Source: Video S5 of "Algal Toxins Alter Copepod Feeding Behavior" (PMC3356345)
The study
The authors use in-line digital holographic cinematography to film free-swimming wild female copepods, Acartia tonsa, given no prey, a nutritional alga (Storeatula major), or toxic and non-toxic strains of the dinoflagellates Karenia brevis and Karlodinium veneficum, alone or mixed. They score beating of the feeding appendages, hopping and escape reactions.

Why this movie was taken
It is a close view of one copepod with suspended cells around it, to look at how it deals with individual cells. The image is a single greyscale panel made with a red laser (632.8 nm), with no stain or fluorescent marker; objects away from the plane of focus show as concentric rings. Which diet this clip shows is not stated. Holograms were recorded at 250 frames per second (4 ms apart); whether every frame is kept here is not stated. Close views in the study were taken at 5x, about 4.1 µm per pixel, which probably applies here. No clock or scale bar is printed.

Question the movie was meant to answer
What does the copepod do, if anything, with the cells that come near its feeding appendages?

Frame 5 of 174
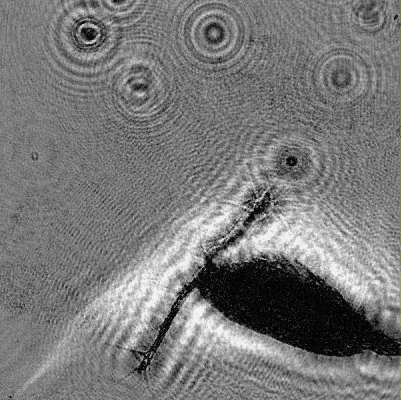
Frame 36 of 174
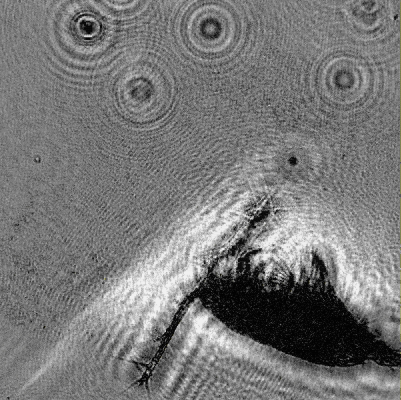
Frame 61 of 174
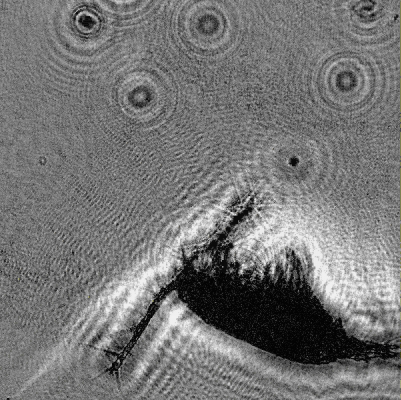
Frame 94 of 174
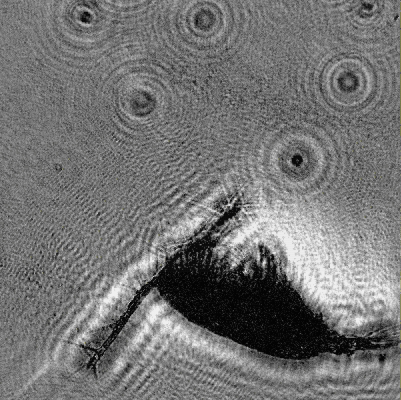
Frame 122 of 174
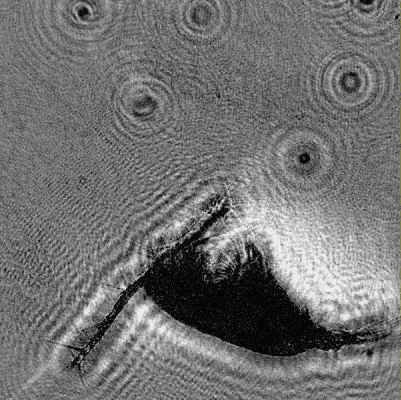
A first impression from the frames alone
The particle speeds up too early for nearness alone: the feeding current may take about 0.1-0.2 s to build. Frames: the particle already drifts slowly before the bout (roughly 0.15 mm/s on the assumed scale and 4 ms frames) and barely changes speed over the first strokes. Its speed then rises about two- to threefold between roughly frames 50 and 85, while its distance to the limbs shrinks by only about a fifth (read by eye from the sheets). Knowledge: momentum spreads through water by viscosity, and over a fraction of a millimetre to a millimetre this takes about 0.1 s to 1 s. Inference: much of the early speeding up could be the current switching on, not approach through a steady current. If so, short feeding bouts would search less water than steady-current models predict. The notes credit the acceleration to approach alone.

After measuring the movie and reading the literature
Copepod's pull on distant water starts late
In one filmed bout, a cell about a millimetre from a copepod hardly moved when the feeding limbs began beating at full strength and then sped up over the next 0.1-0.2 seconds, more steeply than its small gain in nearness would suggest, while the copepod itself was lurching forward and slowing down.

What is untested comes first: there are no inert beads, no true depth and no bout without body motion here, so the cause cannot be settled. All numbers come from one bout of one animal.

The copepod is sinking quietly when, at frames 35-36, its feeding limbs open and beat at about 60 Hz. A small cell about 1 mm ahead, already drifting at about 0.13 mm/s, hardly responds to the first strokes: its excess motion toward the limbs is 0.07 px/frame over frames 37-47. It then speeds up. Between frames ~50 and ~87 its total speed rises 2.5-fold while the distance shrinks 16%. The first reader's observation is correct.

Nearness alone is a poor account. A steady power-law current over-predicts all six early windows (chi2 69, 21 windows). Placing the cell out of the plane rescues the fit (chi2 28) only with an implausible exponent of 15, and the cell's ring pattern gives no sign of a depth change. Of five other cells, two also speed up late with little or no approach, one while approaching, and two show little clear response. The strokes themselves do not ramp up.

Two causes remain. Viscous spreading over 1 mm takes about 0.25 s (physics). But the reader missed that the animal lurches forward at about 1.3 mm/s at onset and slows to about 0.3 mm/s over the same period. A moving body pushes water ahead, and faster-swimming copepods make shorter-range currents (PMC10336373). A gradual switch-on fits best if the earlier drift is subtracted (chi2 18 against 26 for the body push), but the body push wins if it is not (23 against 27), and the switch-on time moves from 0.24 to 0.08 s. In the slow-body part alone, both terms together fit best. I infer that both act, with viscous spreading as main cause at about 30%. One of four other movies (S4, one cell) shows a similar rise, weakly.

The wider claim, that short bouts search less water, is not supported in the animal's frame: closing speed is 1.5 px/frame at once, because it swims.

The source paper already reports the practical result: bouts under 100 ms move cells less than 50 µm (Fig. 4), read as 'sampling'; its grazing model assumes constant flux. Left as new is the time course within a bout and a possible, untested, physical reason for the 100 ms kink. Inert beads tracked in three dimensions at several distances, with and without body motion, would decide it.

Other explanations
1. Forward lurch turning into slow swimming. SEEN: body speed toward the particle is about 1.3 px/frame at onset, about 0.55 by frame 65, about 0.3 by 110. INFERRED: a body moving forward pushes water ahead; faster swimming gives a narrow short-range current, near-hovering a wide one (PMC10336373). For: steady inflow minus a body-speed term has chi2 26 against 18 for the ramp with drift subtracted, and wins (23 v 27) without. Against: over frames 64-101 body speed is nearly constant while excess doubles, 0.30 to 0.64, for r 220 to 189 px. About 45% as main cause.
2. Steady field, approach only. For: letting the particle lie out of plane brings chi2 to 28, or 22.7 without drift subtraction. Against: this needs exponents of 15 and 11 with a depth offset of 270-300 px (one at the limit allowed), which no steady feeding current is known to have; 2 cells speed up without approaching. About 15%.
3. Limb strokes ramp up: modulation is full at once. About 5%; the stroke pattern does shift after about frame 85.
4. The cell's own swimming: other cells move before the bout, so it cannot be excluded for a single particle. About 5%.
5. Tracking or frame artefact: two trackers agree; frame differences show no repeats. Under 3%.

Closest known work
Nearest: PMC3356345 (source, opened): short bouts barely move cells, pooled over many cells (Fig. 4). Left as new: the time course within one bout, and the forward lurch alongside it. PMC10336373 (Jiang 2023, opened, results and part of discussion): Centropages flow alternates between sinking and swimming patterns within 20 ms; swimming speed sets whether the current is short-range or wide. Same: beating after sinking. Differs: species, flow pattern near the body, no start-up delay at 1 mm. It speaks for rival 1 and, near the body, against a long delay. PMC6882890 (opened, passages): oscillating near-field current of Leptodiaptomus; not bout onset. The 10 searches returned no paper whose title or opening reports the start-up time of a copepod feeding current; only open papers are covered, and classic copepod hydrodynamics is mostly outside them.

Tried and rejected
A first refined tracker jumped several pixels in x and was replaced. The S4 cell track after about frame 90 was lost in the limbs and not used. Against my reading: cells c2, c3 and S1 cell b do not clearly respond; the erfc viscous model fits poorly with a fixed origin; the ramp time changes threefold with drift handling and then loses to the body-push model; an out-of-plane steady field also fits fairly well, though with implausible exponents. The idea that short bouts search less water fails as stated for this animal in its own frame: closing speed is 1.53 px/frame in the first strokes and 0.99-1.27 over frames 55-110, because it swims forward at once.

